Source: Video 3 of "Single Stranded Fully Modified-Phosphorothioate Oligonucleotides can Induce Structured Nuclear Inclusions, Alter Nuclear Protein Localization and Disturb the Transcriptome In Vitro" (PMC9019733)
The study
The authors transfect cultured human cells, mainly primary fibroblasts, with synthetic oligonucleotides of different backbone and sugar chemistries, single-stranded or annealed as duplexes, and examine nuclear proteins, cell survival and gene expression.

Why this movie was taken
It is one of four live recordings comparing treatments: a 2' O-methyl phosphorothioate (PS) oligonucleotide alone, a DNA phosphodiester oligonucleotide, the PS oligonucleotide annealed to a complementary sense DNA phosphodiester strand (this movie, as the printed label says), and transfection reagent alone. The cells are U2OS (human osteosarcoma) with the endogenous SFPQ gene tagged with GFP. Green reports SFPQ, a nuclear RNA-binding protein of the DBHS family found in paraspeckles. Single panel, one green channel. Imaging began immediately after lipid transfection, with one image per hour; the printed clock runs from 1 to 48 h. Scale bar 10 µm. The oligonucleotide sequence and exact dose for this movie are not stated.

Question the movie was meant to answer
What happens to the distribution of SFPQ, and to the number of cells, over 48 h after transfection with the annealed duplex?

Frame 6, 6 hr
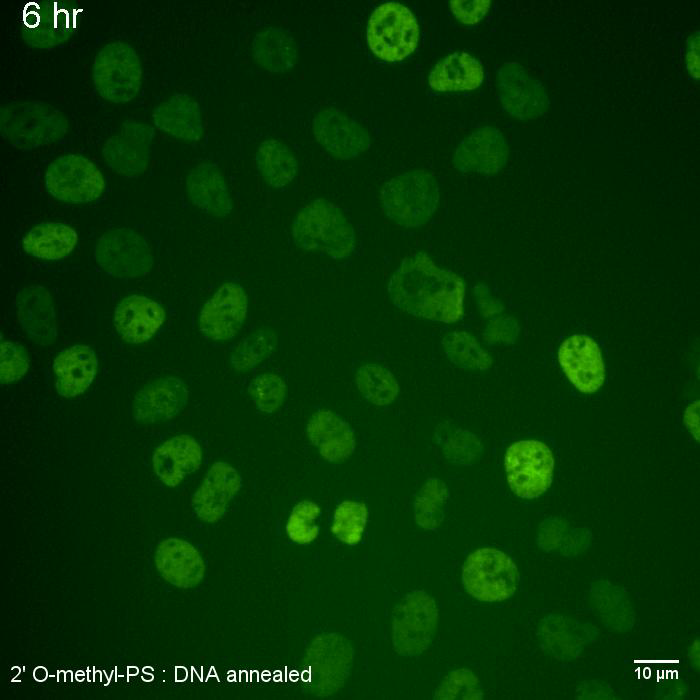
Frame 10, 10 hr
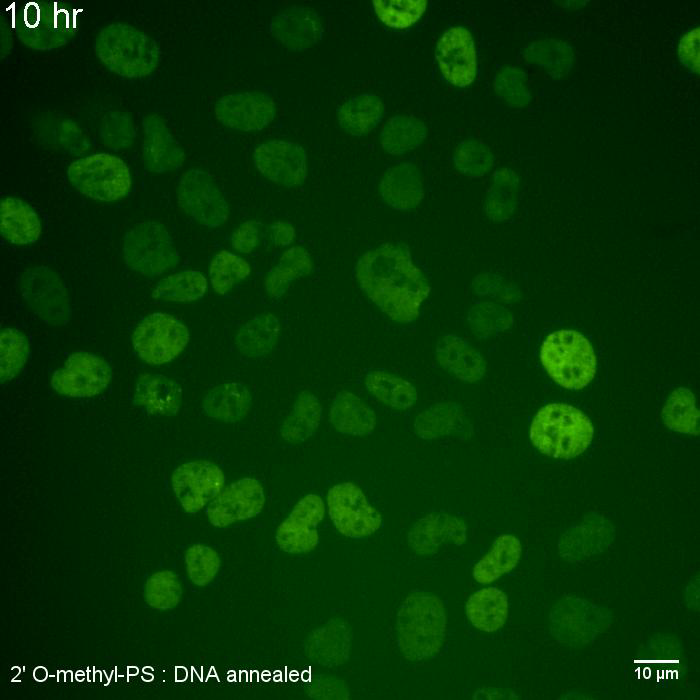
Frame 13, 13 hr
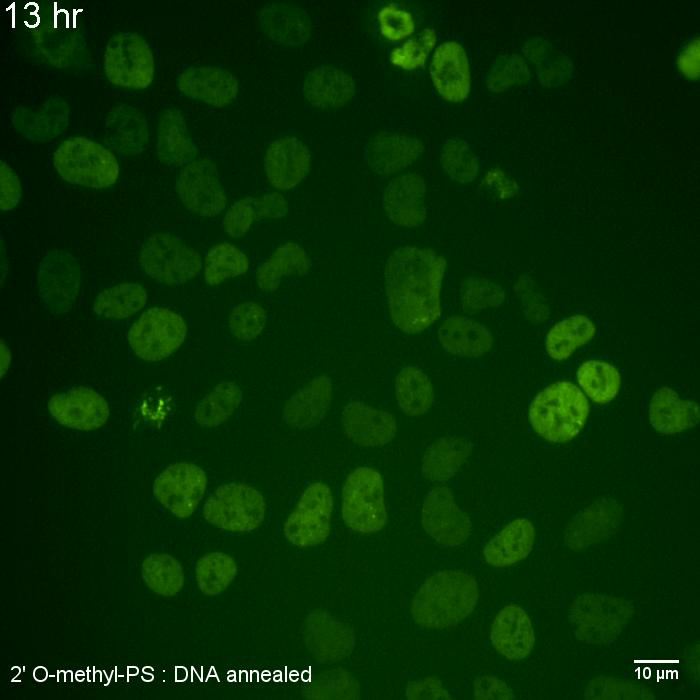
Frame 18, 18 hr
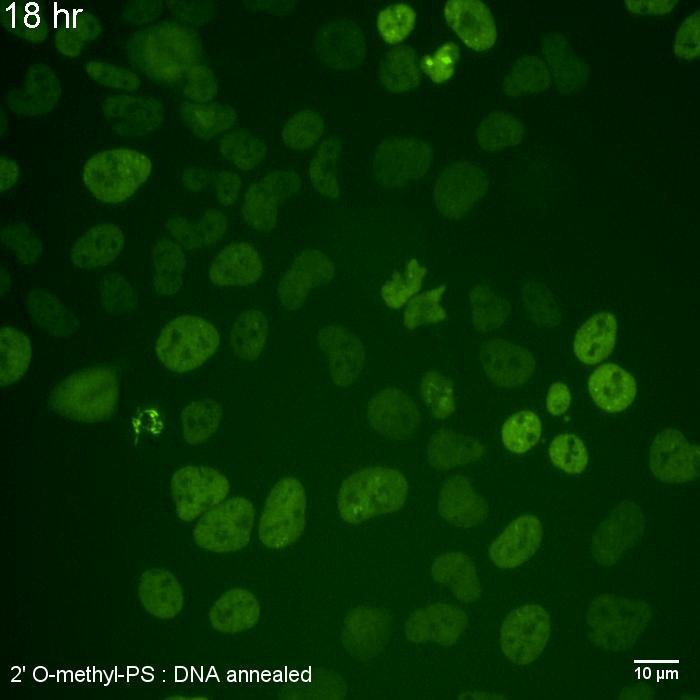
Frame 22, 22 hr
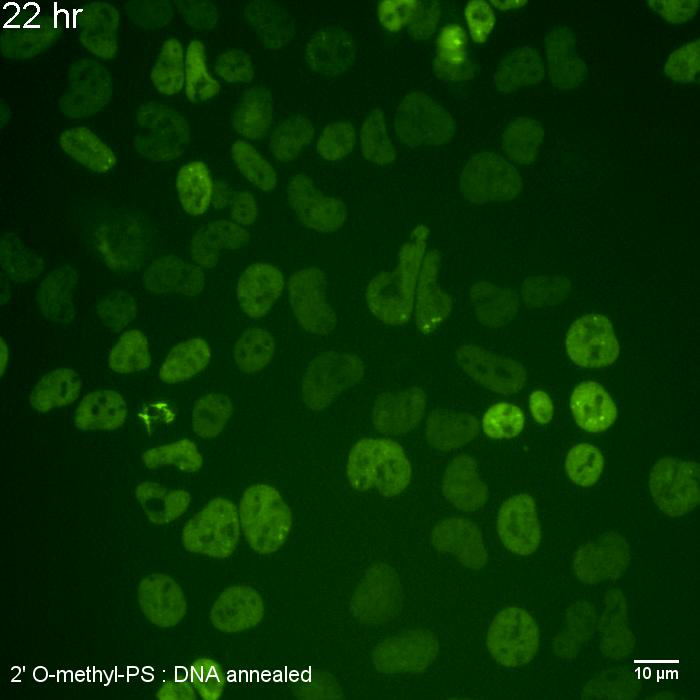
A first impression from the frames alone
A single nucleus converts diffuse SFPQ into a perinucleolar coil, then puncta, then a strand network that lasts more than a day. Frames: the nucleus is diffuse at 6 h and shows brighter SFPQ around a nucleolus-like gap at 7 h. Puncta multiply at 9-11 h, and by 13 h the diffuse pool is nearly gone. A strand network then keeps a similar size and place until about 40 h and compacts at 41 h. Neighbours a nucleus-width away divide normally, so the event looks all-or-none in one cell. No mitosis is visible in this nucleus beforehand. Knowledge: PS oligonucleotides bind DBHS proteins and can form nuclear inclusions, and SFPQ can polymerise through its coiled coil. Inference: PS strand freed from the duplex may have passed a local nucleation threshold at the nucleolar border, and the dead or arrested nucleus then kept a solid polymer. The ordered route from perinucleolar coil to puncta to strands, and its slow timescale, are not explained by the background.

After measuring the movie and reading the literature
Known drug-induced protein filaments in one nucleus
One nucleus in cells given the supposedly protective duplex still turned its evenly spread SFPQ protein into lasting filaments, a known effect of the single-stranded drug that the authors themselves marked in this very cell.

Limits first. This is one nucleus in one field. The tests for its cause, a labelled oligonucleotide, a nucleolar marker and a caspase dye, are not in this movie and cannot be run on it.

What is seen. One dim interphase nucleus in the duplex well loses its even SFPQ over about six hours, without dividing in the first eight frames. At 6-7 h the protein is modestly brighter in a ring about 1-2 µm from a nucleolus-like gap, unlike the one neighbour measured. Granules multiply at 9-11 h and most signal is in strands by 12-13 h. Texture rises from 0.25 to 0.86 by 12 h and peaks at 1.22. Nuclear area halves while total fluorescence falls about a fifth, so protein is mainly redistributed. Strands thicken, move with the cell, collapse at 41-42 h and are gone at 44 h.

Does it repeat? Yes with PS alone, where one nucleus was followed through the same steps. Objects above 0.8 were 26 of 2,130 here (25 of them this nucleus), 40 of 1,654 with PS alone, 0 of 2,341 with phosphodiester and 1 of 2,256 with reagent. The reagent object is beaded for a single frame and unexplained. At a looser threshold the conditions do not separate well, so the evidence is for persistent filaments, not for puncta.

What it means. The best reading is the ordinary PS inclusion in a rare cell despite the partner strand. Free PS strand is inferred; it could be left unannealed or be released in the cell, as shown for another heteroduplex. Collapse before clumping is unlikely, since the ring forms in a normal-sized nucleus and the paper's caspase signal follows inclusions.

Is it new? Hardly. Supplementary Fig S3(iii) arrows this nucleus at 12 and 24 h. The text and Fig 2E describe formation within 5 h, sequestration by 12 h and coalescence. The authors count inclusions in 8% of hybrid-treated fibroblasts, and Fig 9B shows about 15%, so the abstract's 'none' is too strong. What remains is the onset around a nucleolus-like gap: 1 of 1 here, about two of seven hand-picked Video1 nuclei. That is against a rule. 'All-or-none' also fails: a nearby nucleus carries puncta, and puncta in one Video1 nucleus fade.

Verdict: real, described correctly in outline, and already shown by the authors.

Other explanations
1. Apoptotic collapse first, SFPQ clumping second (about 5%). For: the nucleus shrinks and later collapses. Against: the ring appears in a normal-sized nucleus, strands last about 28 h, and Fig 6A places caspase after inclusions. The deciding test, a caspase dye in this well, cannot be run.
2. Paraspeckles or lipofection stress (about 4%). For: puncta occur in controls, plus the Video4 frame-46 object. Against: no persistent filament nucleus was found in either control.
3. Imaging artefact (<1%). Against: no clipping, neighbours unaffected.
4. Free PS from incomplete annealing versus strand separation in the cell: the movie cannot separate these.

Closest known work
Nearest: PMC9019733 (source, opened). Same cells, same inclusion sequence, and this nucleus is arrowed. Left over: only the onset position around a nucleolus-like gap.
PMC7933600 (opened, passages): a heteroduplex separates in early endosomes and the antisense strand enters the nucleus; different chemistry, no SFPQ.
PMC5348036 (opened, passages): states that P54nrb and PSF lie in perinucleolar regions in MCF7 cells; same location for the protein, no filaments.
PMC12848012 (abstract in search; opened, my keywords matched nothing): NONO/SFPQ form ordered coiled-coil filaments by cryo-EM.
Shen W. et al. 2014 and 2015, cited by the source for gapmer-seeded filamentous inclusions and nucleolar relocation, were not found or opened.

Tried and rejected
Fixed-threshold spot census counted label text and bright mitotic or dying cells. First texture census gave no output and was rewritten. At the looser threshold of 0.45 used in a check, flags did not separate conditions well (main 66, Video1 171, Video2 63, Video4 74), mostly crowded or merged objects late on; the separation appears only at the stricter 0.7-0.8. Intensities after 28 h were mostly dropped for mask merging. Bright objects at the top of the main movie look shrunken, not stranded. A Video4 punctate nucleus at 14-20 h follows a mitosis and is lobed without strands. In Video1 one nucleus's puncta at 8-13 h fade by 22 h: a separate lead that early foci can reverse.

